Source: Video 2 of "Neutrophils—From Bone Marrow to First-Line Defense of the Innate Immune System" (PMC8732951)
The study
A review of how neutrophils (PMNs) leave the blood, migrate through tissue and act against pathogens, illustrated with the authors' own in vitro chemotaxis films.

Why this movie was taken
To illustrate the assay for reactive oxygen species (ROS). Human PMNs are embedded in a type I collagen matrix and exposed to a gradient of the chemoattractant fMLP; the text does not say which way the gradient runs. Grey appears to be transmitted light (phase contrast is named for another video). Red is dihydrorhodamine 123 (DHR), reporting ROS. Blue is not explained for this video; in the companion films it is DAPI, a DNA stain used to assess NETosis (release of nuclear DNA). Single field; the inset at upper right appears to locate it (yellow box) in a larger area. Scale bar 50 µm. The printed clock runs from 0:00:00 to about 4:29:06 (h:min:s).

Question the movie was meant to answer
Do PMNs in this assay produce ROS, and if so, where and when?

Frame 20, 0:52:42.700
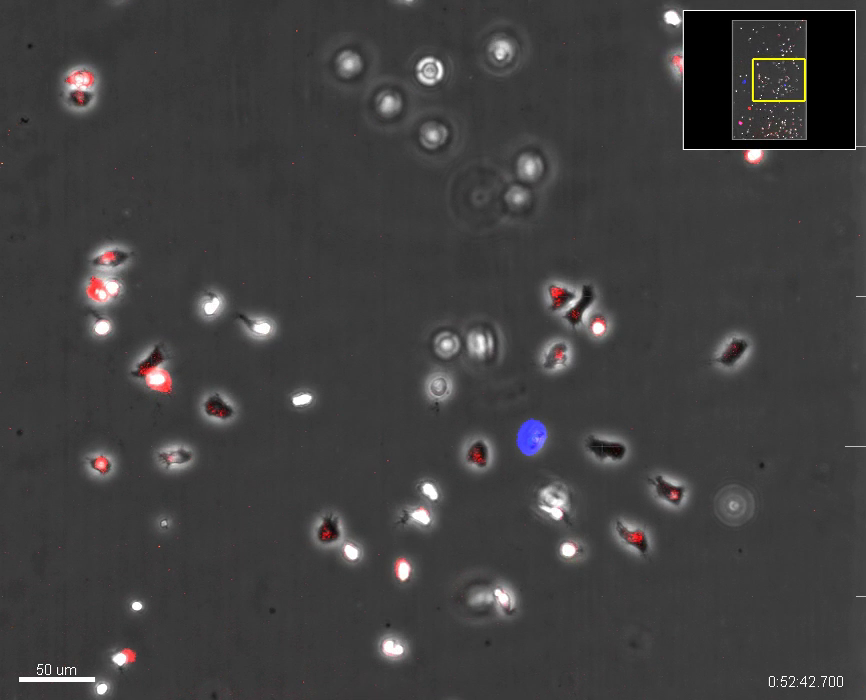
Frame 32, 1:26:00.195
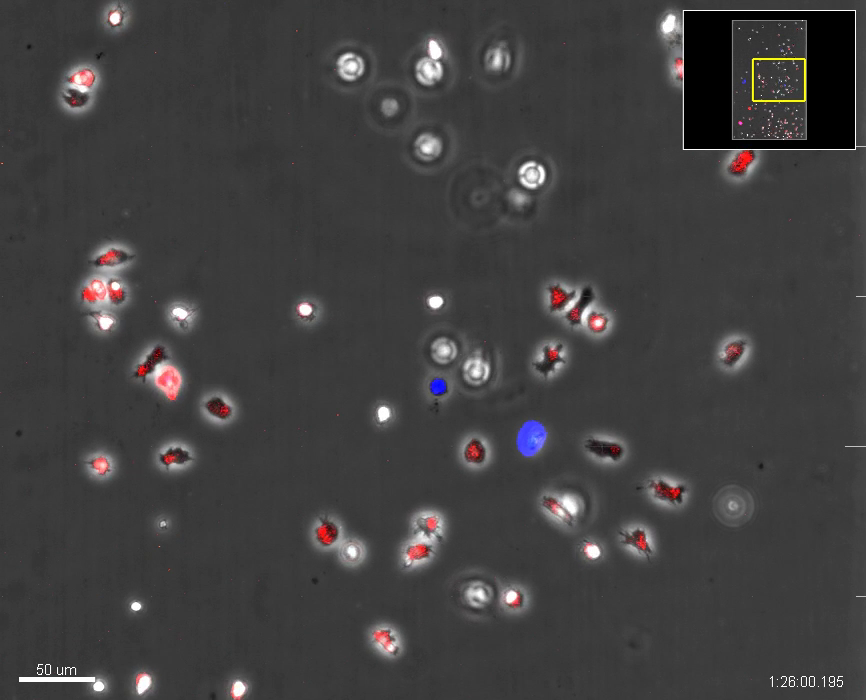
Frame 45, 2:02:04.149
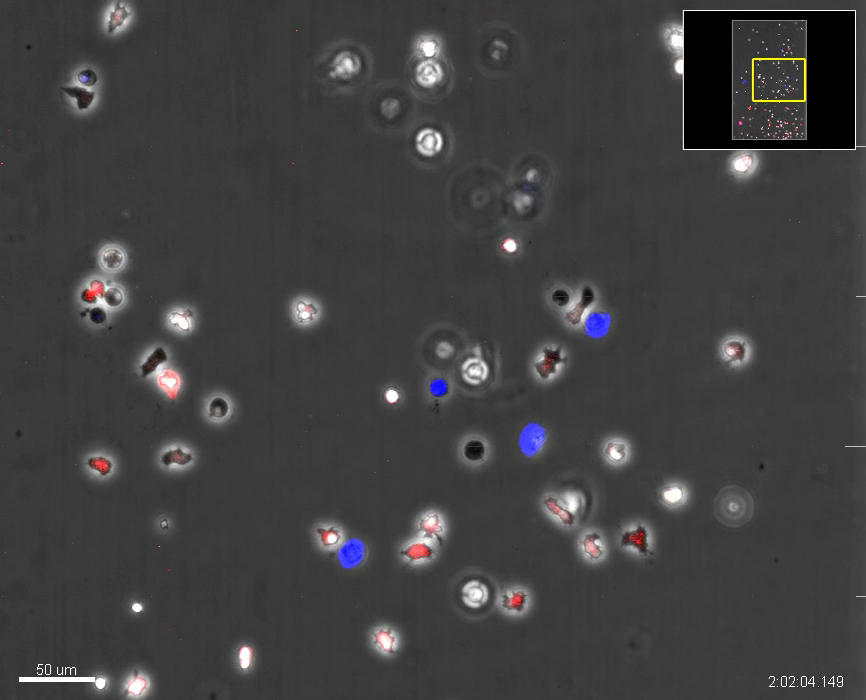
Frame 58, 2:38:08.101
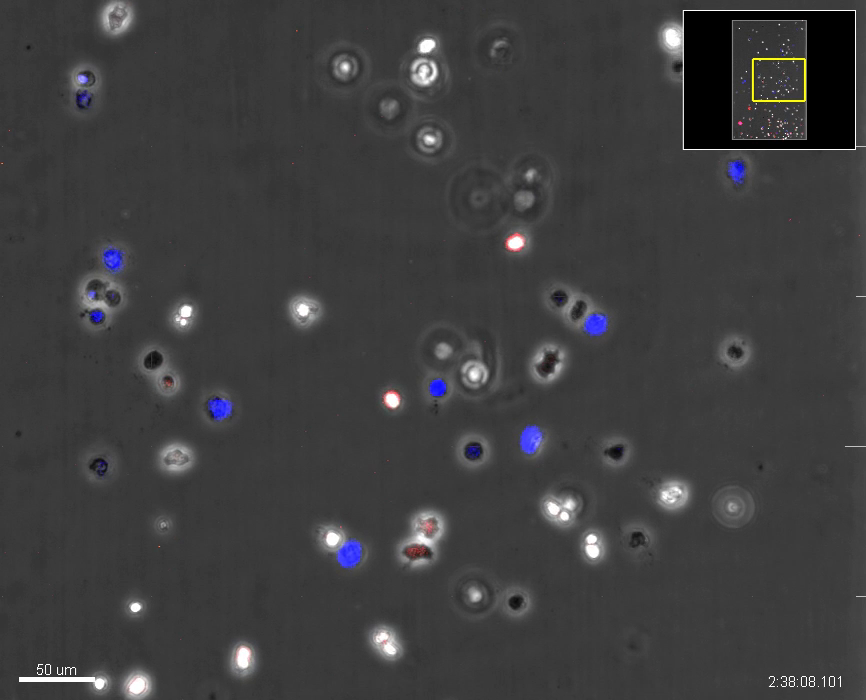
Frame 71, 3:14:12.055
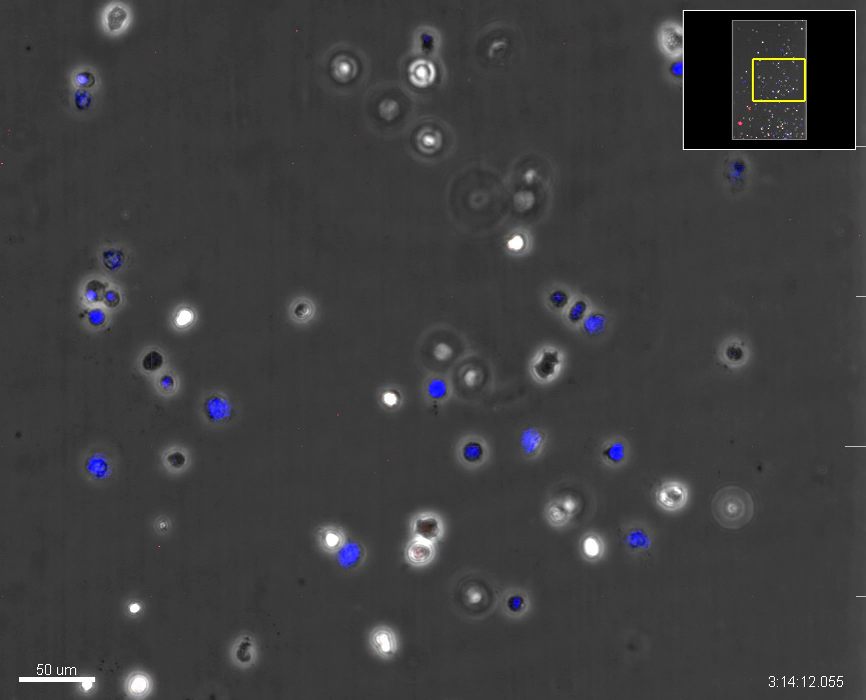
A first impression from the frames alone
A prolonged intermediate death state: DHR-free and phase-dark, but still excluding DNA dye. Seen: the flattened cell left of the first stained corpse is full of DHR at 1:26, pale and nearly DHR-free at 1:31, and round and dark by 1:39. It shows only faint dye by 2:10 and clearer dye later. The left and middle trio cells are dark by 2:02 and 2:38 but stain clearly only around 3:03. The elongated cell on the right goes from dark to stained in about 5 minutes, so the delay varies widely. Known: rhodamine 123 depends on mitochondrial potential, and phase brightness depends on dense cytoplasm. Inference: potential and dense cytoplasm may be lost well before the membrane or nucleus admits the dye. That could be a sublytic pore stage, as described for gasdermin D in other work, or a nucleus that stays sealed inside a leaky cell. Glare can hide DHR while a cell rounds, but not once it is dark.

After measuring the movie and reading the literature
Delayed DNA staining is partly a display effect
In 15 dying neutrophils the DNA dye seems to arrive a median 24 minutes after the cell turns dark, but in a gentler rendering of the same cells this falls to 13 minutes, and in four cells of a separate film with no blue cut-off the dye arrives within about two minutes, so a long dye-free death stage is not established.

What cannot be tested comes first: the blue channel of Video 2 is clipped at zero and raw data are missing, so whether any dark cell truly excluded dye stays open. No pore, nuclear-envelope or potential probe was used.

Neutrophils in this gel migrate, fill with oxidised DHR, stop, round up and die. The first reader saw cells lose DHR and turn dark long before DNA dye appeared. The order is real as displayed: in 15 of 15 cells blue follows the phase drop, median 24 min, range 3-62. The middle trio cell was misread; it darkened near 2:35, not by 2:02.

The length of the gap depends on the rendering. Video 4 shows the same cells with a softer blue scale. All 15 lags shorten, 9 by more than 5 min, and the median falls to 13 min. Four cells timed with a matched cut agree, though the exceptional cell below barely changes. This does not abolish the gap: 9 of 15 cells still lag by over 10 min, two by 34 and 37 min. Lag falls with staining slope (Spearman -0.72), as a floor predicts, but a slow pore would also do this, and lag times slope varies about sevenfold among slow cells. A field-wide blue rise at frames 70-79 also exaggerates the late trio staining.

Video 5 is the independent test, without clipping. In 4 of 4 cells blue starts 0-2 min after the phase drop; two then stain in about 2 min, two over 26-45 min. Limits: four cells, two overlapping, three with some blue before the drop, and a different phase appearance. The comparable dark-sphere state may not have been sampled.

One of 15 cells resists the floor account. Cell (219,408) stays round, dark and blue-free for 22 min even in Video 4, then changes texture and releases a DNA cloud within minutes. It resembles the rounded stage before NETosis rupture: Figure 7B describes about 30 min of bulging and then explosive rupture, and PMC6138659 describes rounding before rupture. Its darkness need not mean lysis.

My reading, about 70% likely, is that most slow cells start taking up dye near the phase drop and the display hides the start. A prolonged pore-bearing or sealed-nucleus stage is not supported, but for three of 15 cells a real dye-free interval is not excluded. What remains as a small lead is the contrast between bursting and slow-filling cells, seen in two experiments and unexplained. The review also assigns Videos 2 and 4 to different collagens although they show the same cells.

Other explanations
1. True sublytic-pore stage (gasdermin D or other), about 8%. For: 9 of 15 lags stay over 10 min in Video 4; slow entry fits limited permeability. Against: 0 of 4 gaps in Video 5; no pore data.
2. Sealed nucleus in a leaky cell, about 7%. For: the slow dye fills a compact body. Against: same Video 5 onset; no envelope marker.
3. Intact pre-rupture rounding of NETosis, about 15% as the main account of the group, 70% for (219,408). For: round, dark 22 min, then burst and cloud; Figure 7B gives about 30 min of bulging before rupture. Against: the other slow cells fill slowly, with no such burst seen at dye entry.
4. Compression lag: minor. Blue increments are spread over the 12-frame cycle, though unevenly (35-139 per phase); Video 4 ramps are smooth.
5. Focus or lamp change: real at about f70-84, exaggerates late staining, cannot explain earlier onsets.
6. Mitochondrial potential loss causing DHR fall: cannot tell. In Video 5 red falls with the phase drop in 4 of 4 cells; in one it falls only 122 to 72 and decays over about 25 min, which fits leakage as well. In D1 DHR fell about 7 min before the phase drop, which fits the reader's order.

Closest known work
Nearest opened: PMC6138659 (passages). Same: cells round up with swollen chromatin (maximal about 82 min, rupture about 116 min with PMA), then burst, like (219,408). Differs: PMA, surface-attached, DNA visible beforehand; no DHR or phase-dark timing. Left as new: only the unanalysed contrast between fast-burst and slow-fill dye entry.
PMC7448108 (passages): same group and assay; ROS peak, nuclear swelling, burst, DAPI; no dye delay.
PMC8589351 (passages): assay source; 1 µM DHR, 5 µM DAPI, 30 s interval, Imaris; no per-cell delay in passages seen.
PMC8732951: source review, Figure 7 as above.
PMC10657445, PMC9699695 (openings only): NINJ1 permeabilization in regulated necrosis; simulated sublytic gasdermin pores. Leads only.
PMC7132277 could not be opened.

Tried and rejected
Blue increments by phase of the 12-frame cycle: uneven but no single phase dominates. Automatic timing first gave false onsets before darkening (negative lags); those rows were dropped and timing redone in windows set by hand from the gray traces, so dark times are semi-manual and differ by 1-2 frames between calls. The V2 and V4 onset cuts differ; a matched cut exists for four usable cells only, not all 15. Three reference cells left the Video 4 crop. Video 3 displays no DNA channel; Video 7 changes zoom and contrast and was not measured. Cell (548,362) hardly stained (peak 6) and was left out of the 15. Gasdermin, nuclear sealing and mitochondrial potential could not be tested.

